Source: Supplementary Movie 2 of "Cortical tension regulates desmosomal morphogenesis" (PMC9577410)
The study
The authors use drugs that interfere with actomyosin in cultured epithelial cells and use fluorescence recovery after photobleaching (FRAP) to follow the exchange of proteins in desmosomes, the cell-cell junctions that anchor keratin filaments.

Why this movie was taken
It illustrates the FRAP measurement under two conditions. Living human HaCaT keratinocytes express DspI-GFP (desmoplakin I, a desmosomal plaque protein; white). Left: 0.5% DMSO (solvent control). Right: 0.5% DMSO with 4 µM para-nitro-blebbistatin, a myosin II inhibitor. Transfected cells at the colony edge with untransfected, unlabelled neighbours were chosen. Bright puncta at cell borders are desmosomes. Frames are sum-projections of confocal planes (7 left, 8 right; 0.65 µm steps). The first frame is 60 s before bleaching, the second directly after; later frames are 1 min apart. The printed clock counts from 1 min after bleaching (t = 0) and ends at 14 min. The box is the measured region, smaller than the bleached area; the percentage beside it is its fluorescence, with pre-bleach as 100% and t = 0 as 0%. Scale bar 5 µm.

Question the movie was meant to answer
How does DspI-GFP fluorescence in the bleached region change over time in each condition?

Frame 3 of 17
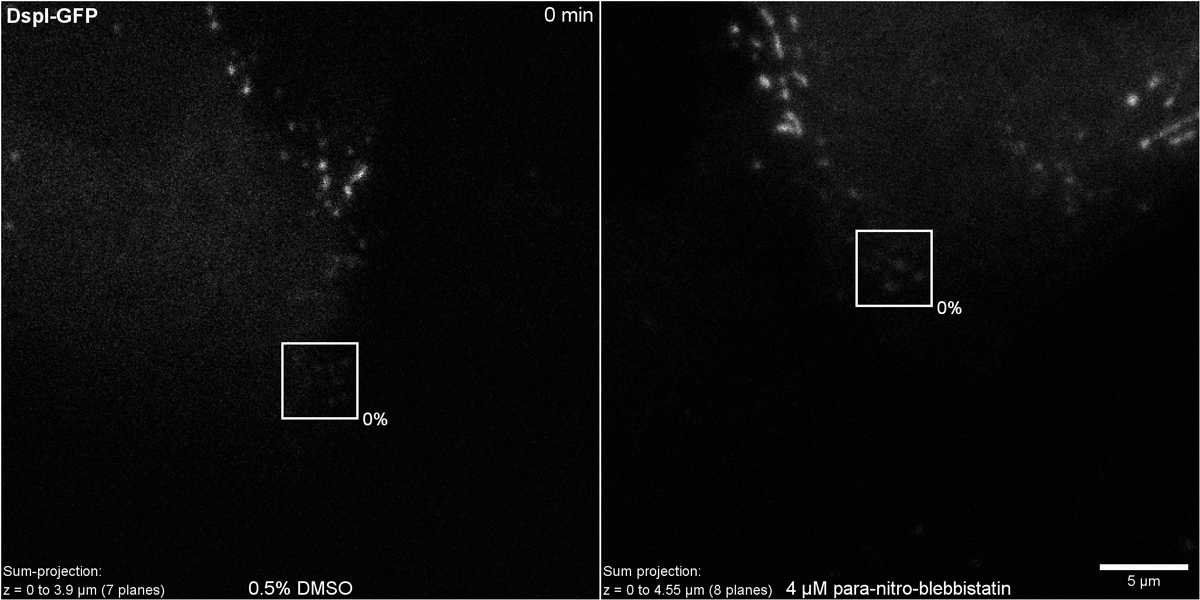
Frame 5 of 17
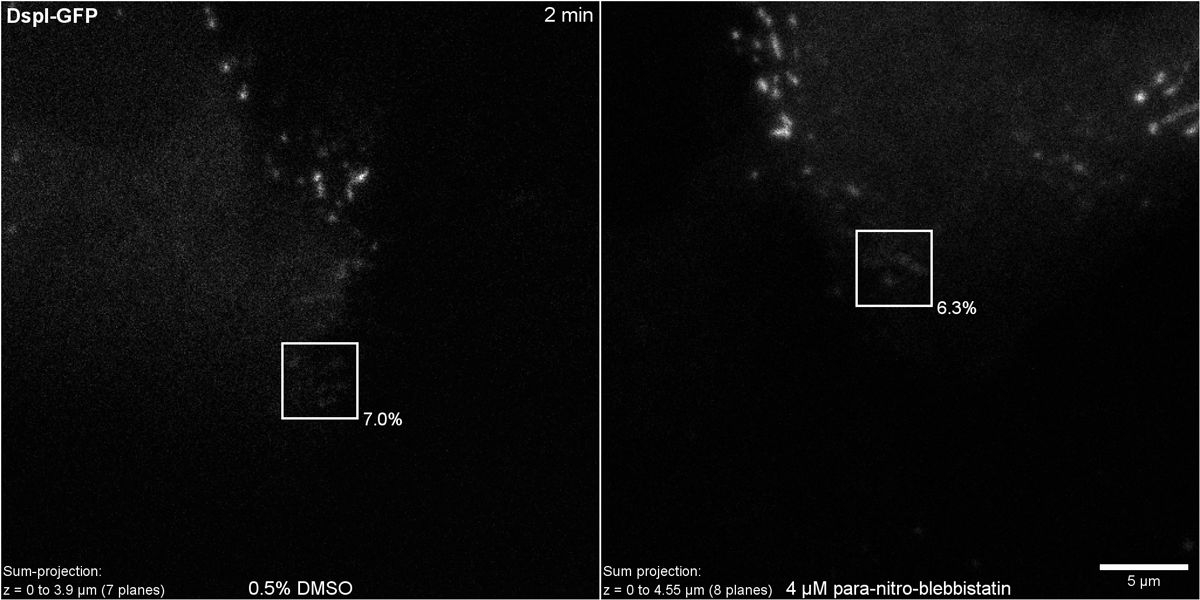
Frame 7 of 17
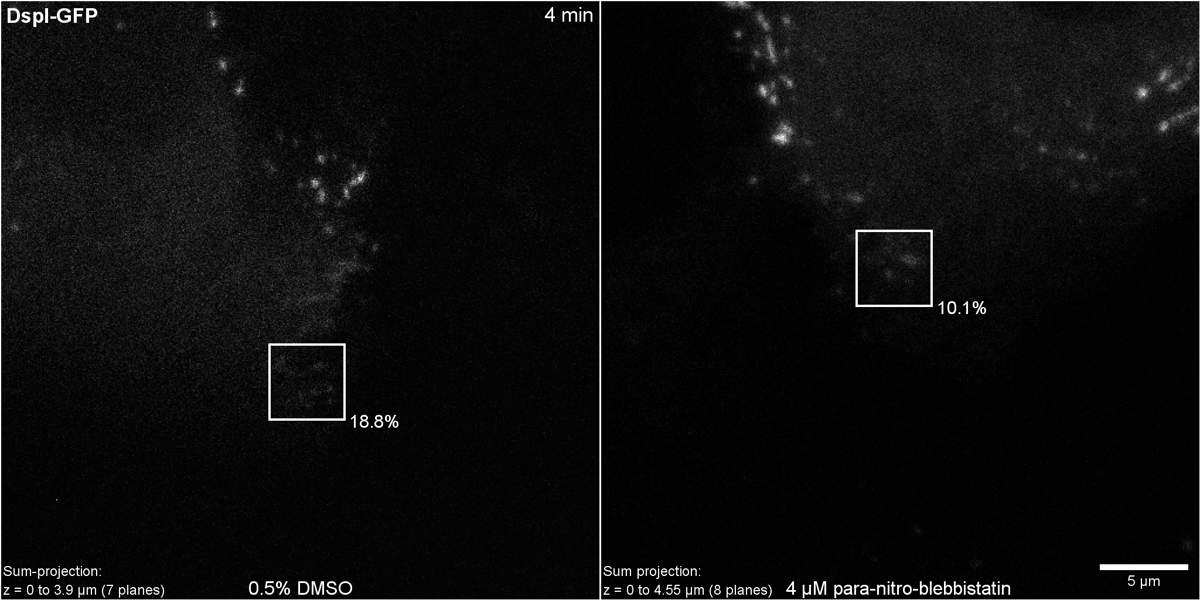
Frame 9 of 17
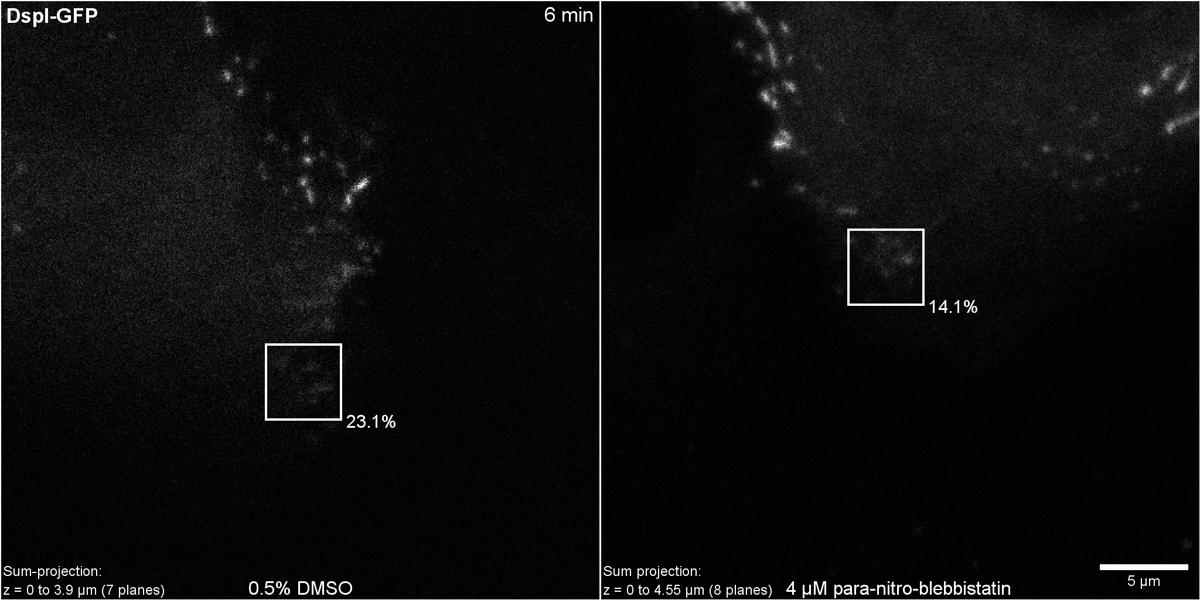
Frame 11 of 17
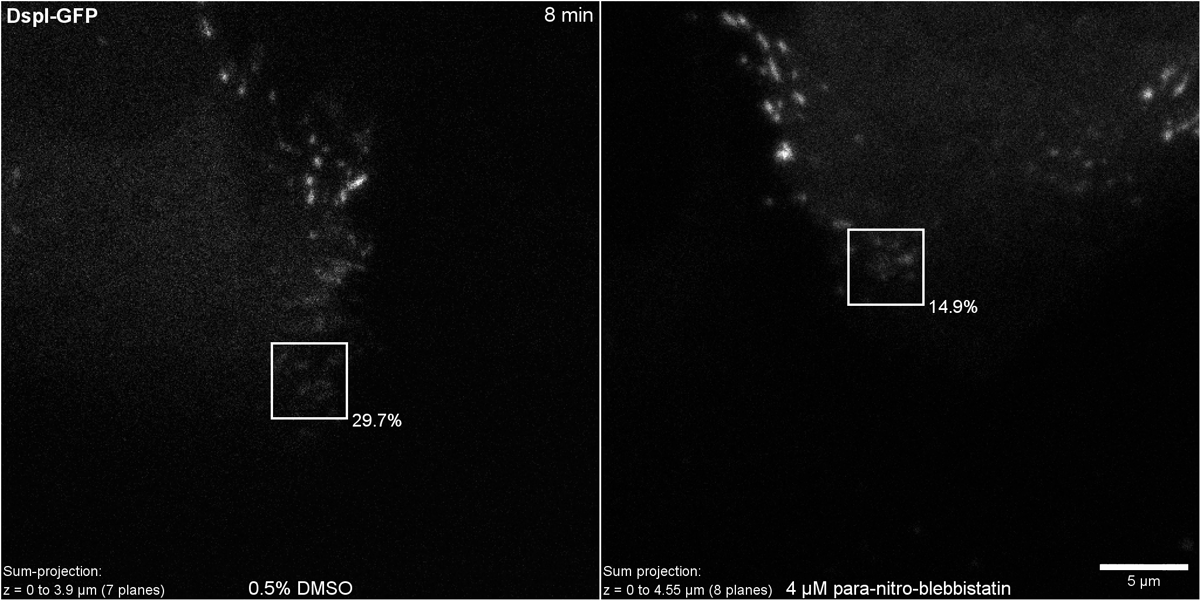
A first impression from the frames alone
Plaques on the two flanks of the inhibited cell slide in opposite directions around its corner, like a slow circulation. Frames: the cluster, the dim puncta and the short streak on the box-side border all slide about 1-3 µm toward the cell's tip. Dim plaques on the opposite flank slide away from the tip, and the bright group farther along that flank shifts roughly 1 µm the same way. Stage drift would give one common direction, so it cannot explain this. Inference: the plaques may report a rotation or swirl of the labelled cell's cortex and keratin network, or shear between this cell and its neighbours, continuing in the drug. Each plaque must stay paired with a half in an unlabelled neighbour, so either the neighbours' halves travel too or the junctions slip as units. The notes record the opposite motions but not a single rotation as their cause. Myosin inhibition may be only partial.

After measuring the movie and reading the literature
Junction plaques drift oppositely; rotation not supported
In one skin cell treated with a myosin inhibitor, junction plaques on its two sides really do slide 1–3 µm in different directions along its borders, but the plaques at the corner between them do not follow, so the cell does not appear to turn as one body, and plaques also slide in untreated cells.

Missing tests first: no z-stacks, no visible neighbours, no keratin or actin in this cell, and one treated cell only. The cause of the motion is therefore untested.

The motion itself is real. On the box side 9 of 9 tracked plaques moved down toward the cell's corner; on the other side 14 of 14 moved up and 13 of 14 to the right. Typical distances were 2.0 µm down on the left, 2.4 µm right and 1.4 µm up for the dim right plaques, and 1.7 and 0.9 µm for the bright ones. Clean spots on bare glass stayed within 0.1 µm, so the stage did not drift. The flanks are opposed along the borders but not antiparallel, because 7 of 9 left plaques also ended further right.

The proposed circulation is not supported. If the cell or its cortex turned as a body, the plaques at the corner should have been swept about 2 µm sideways. With the printed box masked, they moved about 0.4 µm in summed short steps; a control recovered known shifts. Direct comparisons over long intervals were inconsistent, because the cluster changes shape as it recovers. Second, in frames 1-9 neither flank taken alone shows the rotation that the overall fit requires, although their own rotations are not clearly different from zero. Third, upward motion on the right nearly stops after frame 9 while the left goes on. Against my reading, an overall rotation remains statistically significant in every window, including the late one, so a partial swirl that spares the corner is possible. I give whole-body rotation about 7%.

Plaques also slide without drug. In the DMSO cell, plaques on the one visible border move toward the free edge by up to about 2.4 µm. In Movie 3 before drug, border groups of one cell go different ways with almost no rigid rotation, though with a rotational part in a deformation fit. In Movie 1 before drug, borders move mostly together. Divergent borders thus appear in 1 of 2 other suitable movies and are not specific to the drug.

The likeliest account, by inference, is separate remodelling of each border, perhaps with shear between neighbours. Nearest in print is PMC7010626, where desmosomes and keratin move together in HaCaT colonies. The source paper treats movement as a FRAP nuisance; Figs 1, 3, 4, 7 and S2-S3 show no measurement of it. What is left as new is small: one treated cell whose desmosome rows keep sliding.

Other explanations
1. Rotation or circulation of the whole cortex: about 7%. For: 9/9 and 14/14 signs, significant all-track fit (R2 over translation 0.20-0.48). Against: boxed corner plaques, mismatched within-flank rotation. A partial cortical swirl that spares the corner cannot be excluded.
2. Shear and stretch between two neighbours moving differently: about 18%; overlaps with the best explanation. For: affine R2 0.24-0.64 beats rigid in each window. Against: affine has more parameters, leaves over a third unexplained, neighbours are unseen.
3. Turning migration with asymmetric keratin flow: about 5%, untested here.
4. Tilt, focus or mistracking: about 5%. Bright, stable plaques agree with dim ones, but sloping overlap could project height change as lateral shift; needs z-stacks.
5. Stage drift: excluded by glass spots.
6. Reaction to bleaching: unlikely, since sliding occurs in unbleached Videos 1 and 3; right-flank motion was fastest early, so not excluded for this cell.

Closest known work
PMC7010626 (opened) is nearest: same laboratory, HaCaT colony edge; keratins are "permanently associated with desmosomes moving together as a structural unit", and coordinated motility of aligned desmosomes is discussed (citing Windoffer 2002). Same: rows of plaques that move together. Different/left as new: opposed directions on two borders of one cell, and motion in a myosin inhibitor; neither appeared in the passages read.
PMC7067805 (opened): inward keratin flow and asymmetric flow in turning single keratinocytes. Same: left-right asymmetry in a keratinocyte. Different: keratin rather than desmosomes, single cells.
PMC9577410 (source, opened): movement only as a FRAP nuisance.
Ten searches in total limited the reach; other hits were seen as titles and openings only.

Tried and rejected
Whole-region phase correlation locked to the overlay box or jumped. Interior tracks are speckle. First boxed-plaque matching (+0.17, -0.39 µm) was discarded because its search window could not have shown a 2 µm shift; repeated with the box masked. Reverse rotation within flanks, stated in my first draft, withdrawn: intervals mostly include zero. Stationary tip, withdrawn. Video3: rigid rotation is negligible before drug (1.5 deg, R2 0.01), but an affine fit has R2 0.55 with a rotational part of 10.6 deg, so swirl-like deformation is not absent there. Video3 border groups moved at lower median speeds late in drug (about 0-0.2 µm/min) than some before it (0.24-0.32); without an undrugged time control no drug effect is claimed.

